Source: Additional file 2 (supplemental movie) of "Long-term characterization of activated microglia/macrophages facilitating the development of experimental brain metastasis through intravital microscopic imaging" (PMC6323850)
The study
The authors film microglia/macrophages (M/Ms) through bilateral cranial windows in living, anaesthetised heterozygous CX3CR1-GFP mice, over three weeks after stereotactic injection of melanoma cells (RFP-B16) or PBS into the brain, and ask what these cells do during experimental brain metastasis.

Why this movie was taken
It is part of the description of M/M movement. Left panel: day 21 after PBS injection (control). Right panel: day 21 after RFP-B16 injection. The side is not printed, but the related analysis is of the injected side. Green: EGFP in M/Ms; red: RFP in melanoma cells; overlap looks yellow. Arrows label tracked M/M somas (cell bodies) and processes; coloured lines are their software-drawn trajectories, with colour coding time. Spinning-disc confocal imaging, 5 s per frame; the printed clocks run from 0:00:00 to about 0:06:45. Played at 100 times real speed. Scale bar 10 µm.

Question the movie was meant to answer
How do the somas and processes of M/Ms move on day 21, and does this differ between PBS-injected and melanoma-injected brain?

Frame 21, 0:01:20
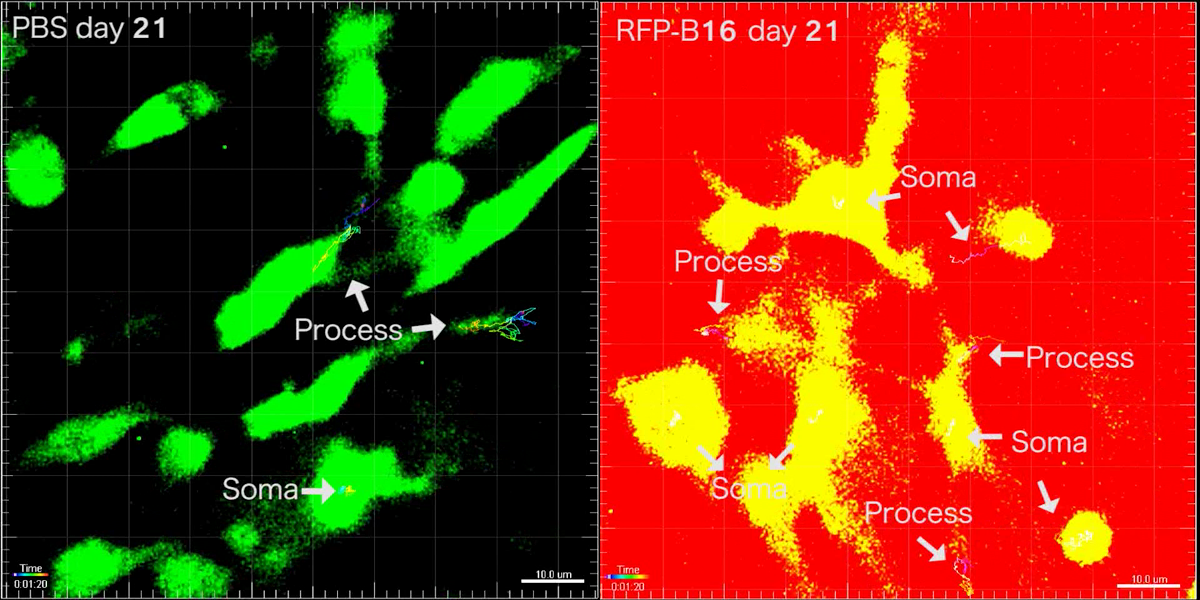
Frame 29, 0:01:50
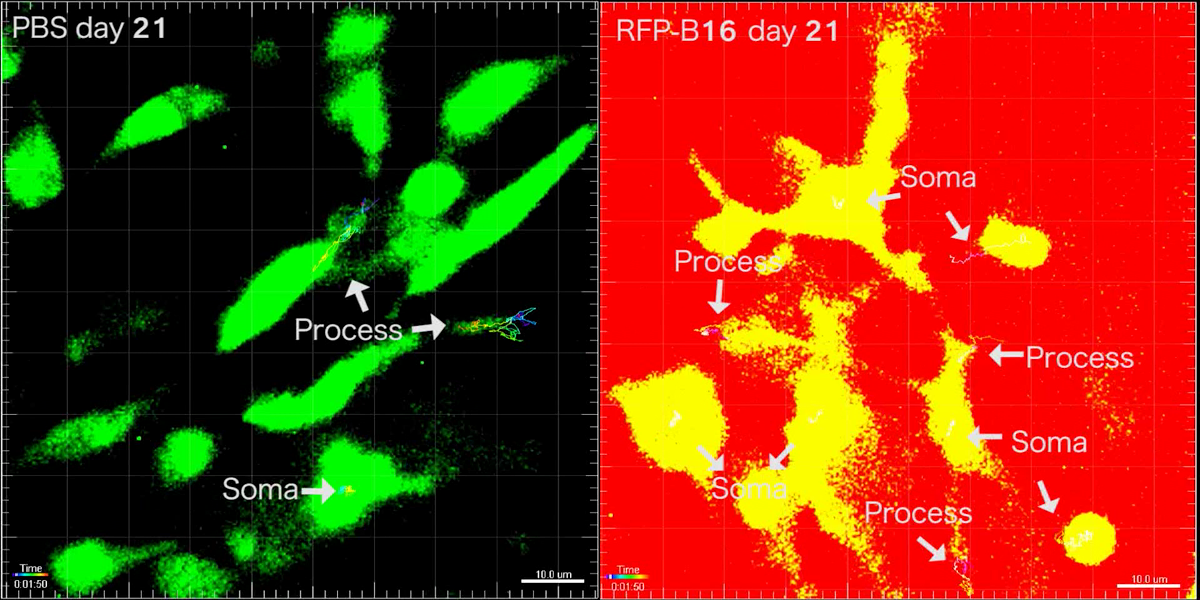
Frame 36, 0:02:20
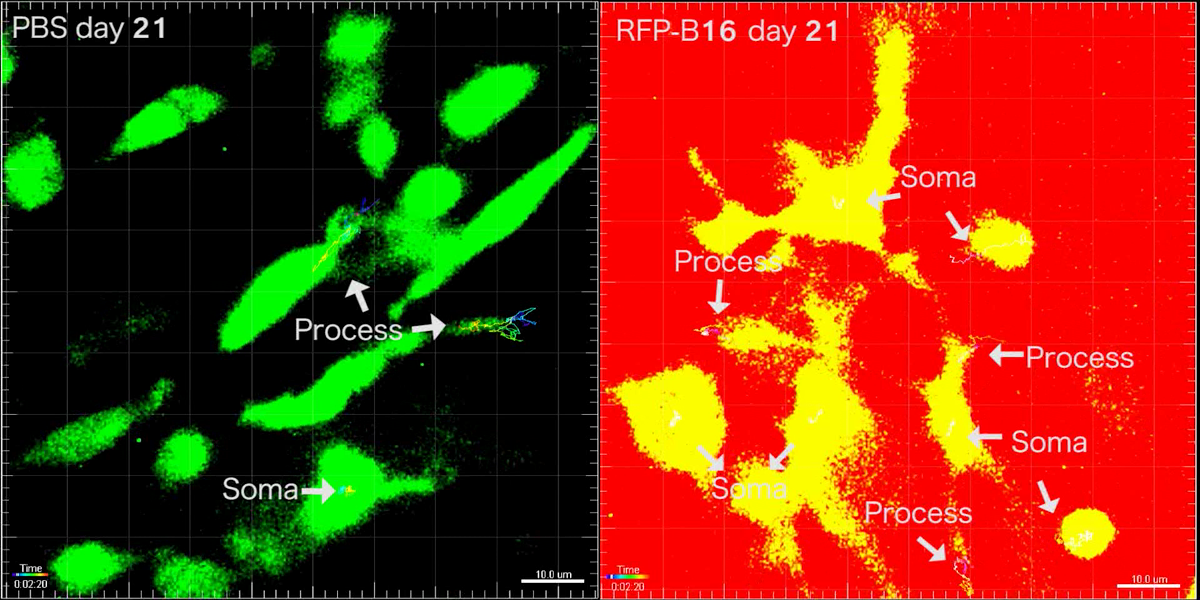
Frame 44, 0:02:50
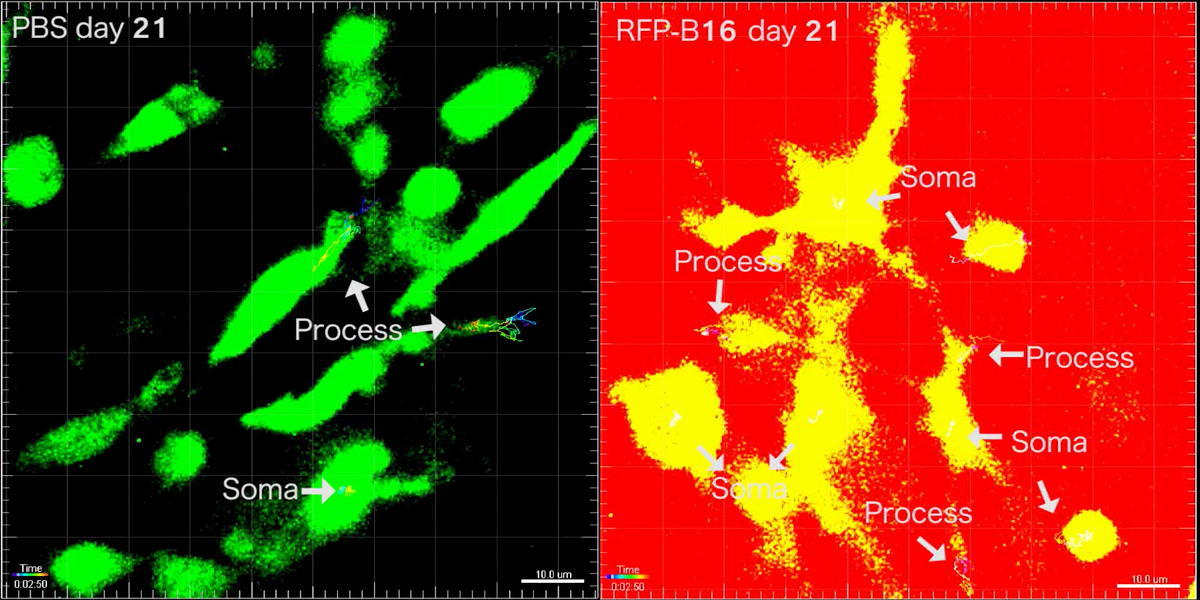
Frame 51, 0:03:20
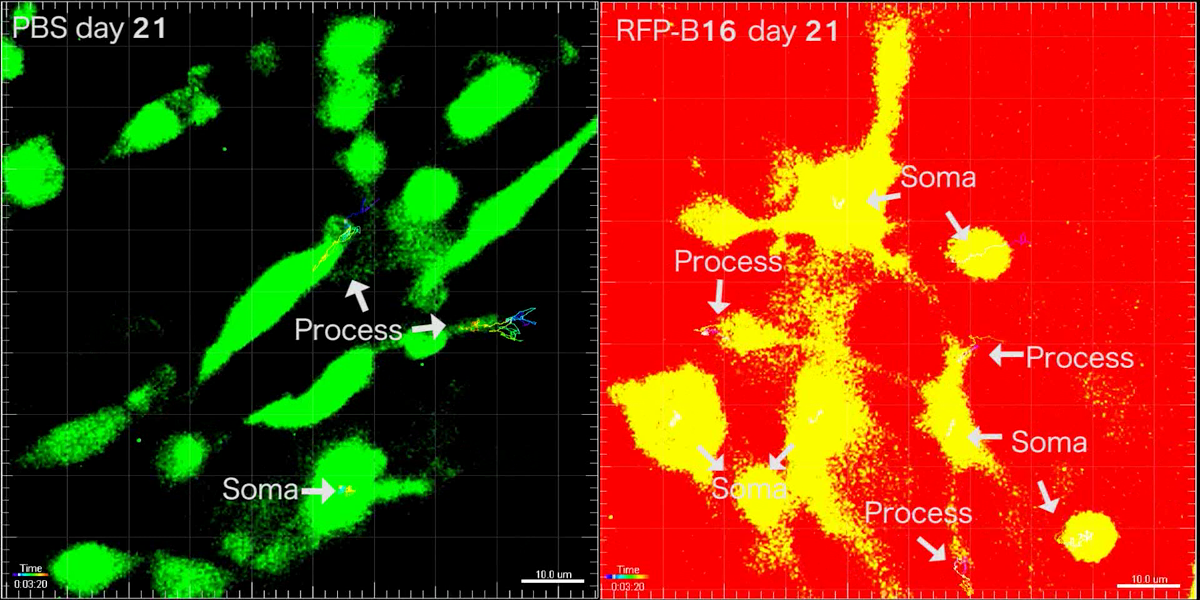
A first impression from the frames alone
The crawling cell may be heading for the same rounded object that other M/Ms border, rather than for the branched M/M. Seen: a rounded area of roughly 15 µm without EGFP becomes more clearly outlined from about frames 21-35, as haze and arms define its left, upper and lower borders. The upper compact M/M crawls from outside and slows next to the end of the arm bordering this area (80-100). The notes treat the branched M/M as the destination and list the enclosure separately. Inference: one hidden target (a melanoma cell, dying cell or vessel) could organise both the encircling arms and the migration. RFP saturation hides what is inside, and the gap may simply be unoccupied space or a vessel that constrains the arms.

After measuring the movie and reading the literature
Crawling brain macrophage meets neighbour's arm, not gap
In a mouse brain with melanoma, a rounded gap between several immune cells is real, but it is already outlined at the start, is not progressively surrounded, and the one crawling cell heads past its centre and meets a neighbouring cell's arm, so this movie gives no good evidence of a hidden target in the gap.

What cannot be tested comes first: the red display is saturated, there is no vessel or death marker, and there is one area, one crawling cell and no second movie. The contents of the gap and any cause of movement are therefore unknown.

In the melanoma panel several green microglia/macrophages border a rounded area without green signal, while a compact cell crawls in from the right. The first reader proposed one hidden object drawing both the bordering arms and the crawling cell. The area and the crawl are real; the link is not supported.

The area is about 12-15.5 µm across and present throughout. It is best enclosed in the very first frame, when an almost continuous strand closes it below. Later the upper arm thins and the lower strand fades, so it becomes rounder and cleaner but less enclosed. Rim coverage falls from start to end in 9 of 9 versions of the measure, whereas an artificial closing ring is detected as a rise to 0.96. Some versions recover slightly at the end, when a thin strand bridges the right side. That follows a field shift from about 265 s and dimming at the right edge, so a change of plane may contribute.

The one crawling cell moves about 11 µm left and 1.4 µm down after drift correction. Its heading misses the area's centre by 29°, more than the area's half-width, and lies between the branched cell's soma and arm. It closes on that mass from 9.7 µm to touching near frame 81 and stays outside the area. Its distance to the area does fall, from 25.6 to 16.8 µm, and the second compact cell also ends 3.1 µm nearer; these count for the first reader. But over 20 minutes of drawn tracks only 3 of 6 somas and 1 of 3 processes end nearer, and the rim process ends further away. One track cannot fix a target: another small gap fits it within 1°.

Such gaps are not special: another in this panel is enclosed about as fully, and PBS tissue has partly enclosed ones. A vessel remains possible, since Fig. 1c shows green-free lumens.

The paper plots pooled motility, not targets, and proposes dead-cell signals after seeing macrophages around apoptotic neurons in fixed tissue. Microglia surrounding visible breast cancer cells in living brain is published (PMC7081703). Nothing new is established.

My conclusion, about 75% likely: an ordinary intercellular gap, with one cell crawling up to a neighbour's arm. Whether the arm attracts or stops it is inference. Raw, unsaturated stacks with a vessel dye would decide.

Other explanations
1. Hidden focus (melanoma or dying cell) organising arms and migration. For: several M/Ms border the area; 2 of 2 compact cells end nearer; a late strand on the right. Against: coverage falls, heading misses, crawler ends beyond the arm; 3 of 6 somas and 2 of 3 processes do not near it. About 8%.

2. Vessel or other fixed structure moulding the arms. For: persistent round edge, few EGFP speckles inside; Fig. 1c marks vessel lumens as EGFP-free spaces in day-21 tissue. Against: RFP inside is at the display ceiling, 251.4-251.7 against 251.2-251.9 in other clean areas; weak, because haze at this gain could fill a lumen. No dye. About 12%.

3. Focus or drift effect. For: shift and right-edge RFP loss begin near 265 s. Against: fading of the lower strand comes before any shift. May explain the late strand only; about 5% as the main cause.

4. Another empty area is the target. Net heading points within 1° of a small gap under the branched cell's arm. Picked after the fact: it only shows that many targets fit one track. No probability given.

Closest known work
Nearest, opened (passages): PMC7081703. Two-photon imaging of microglia surrounding and directly interacting with breast cancer cells in living mouse brain, contacts rising from day 5 to 7. Same idea of encirclement; there the target is visible, the tumour differs and the timescale is days.
PMC6323850 (source, opened): day-21 M/M soma motility in melanoma metastases, and M/Ms around apoptotic neurons in fixed tissue; no live convergence on an object.
PMC6469801 (opened, passages): intravital imaging of microglia contacting and phagocytosing visible tumour cells hours to days after inoculation.
Not opened, abstract openings only: PMC6925219 (microglia migrate to vessels in systemic inflammation); PMC4073275 and PMC9674339 (phagocytes and dying neurons in zebrafish).
What is left as new: nothing established. Only a single crawling cell meeting a neighbour's arm, one event.

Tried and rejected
- Fixed-centre rim coverage alone: affected by late drift, so repeated with drift correction and recentring; all fall start to end.
- Late RFP dimming to see contents: reaches only the right edge; the gap stays saturated.
- Cell-to-nearest-EGFP distance in a check returned a constant 5.4 µm, picking up the cell's own edge; discarded and replaced in a check.
- Blue channel with gain: overlays and compression edges only.
- Automatic cell track fails around frame 91, interpolated.
- PBS coverage uses a coarse grid with overlapping points: shows such gaps exist, not a rate.
- Start and end points of drawn tracks in a check come from hue; approximate, not drift-corrected, and tracks that double back (branched soma) are reduced to two points.

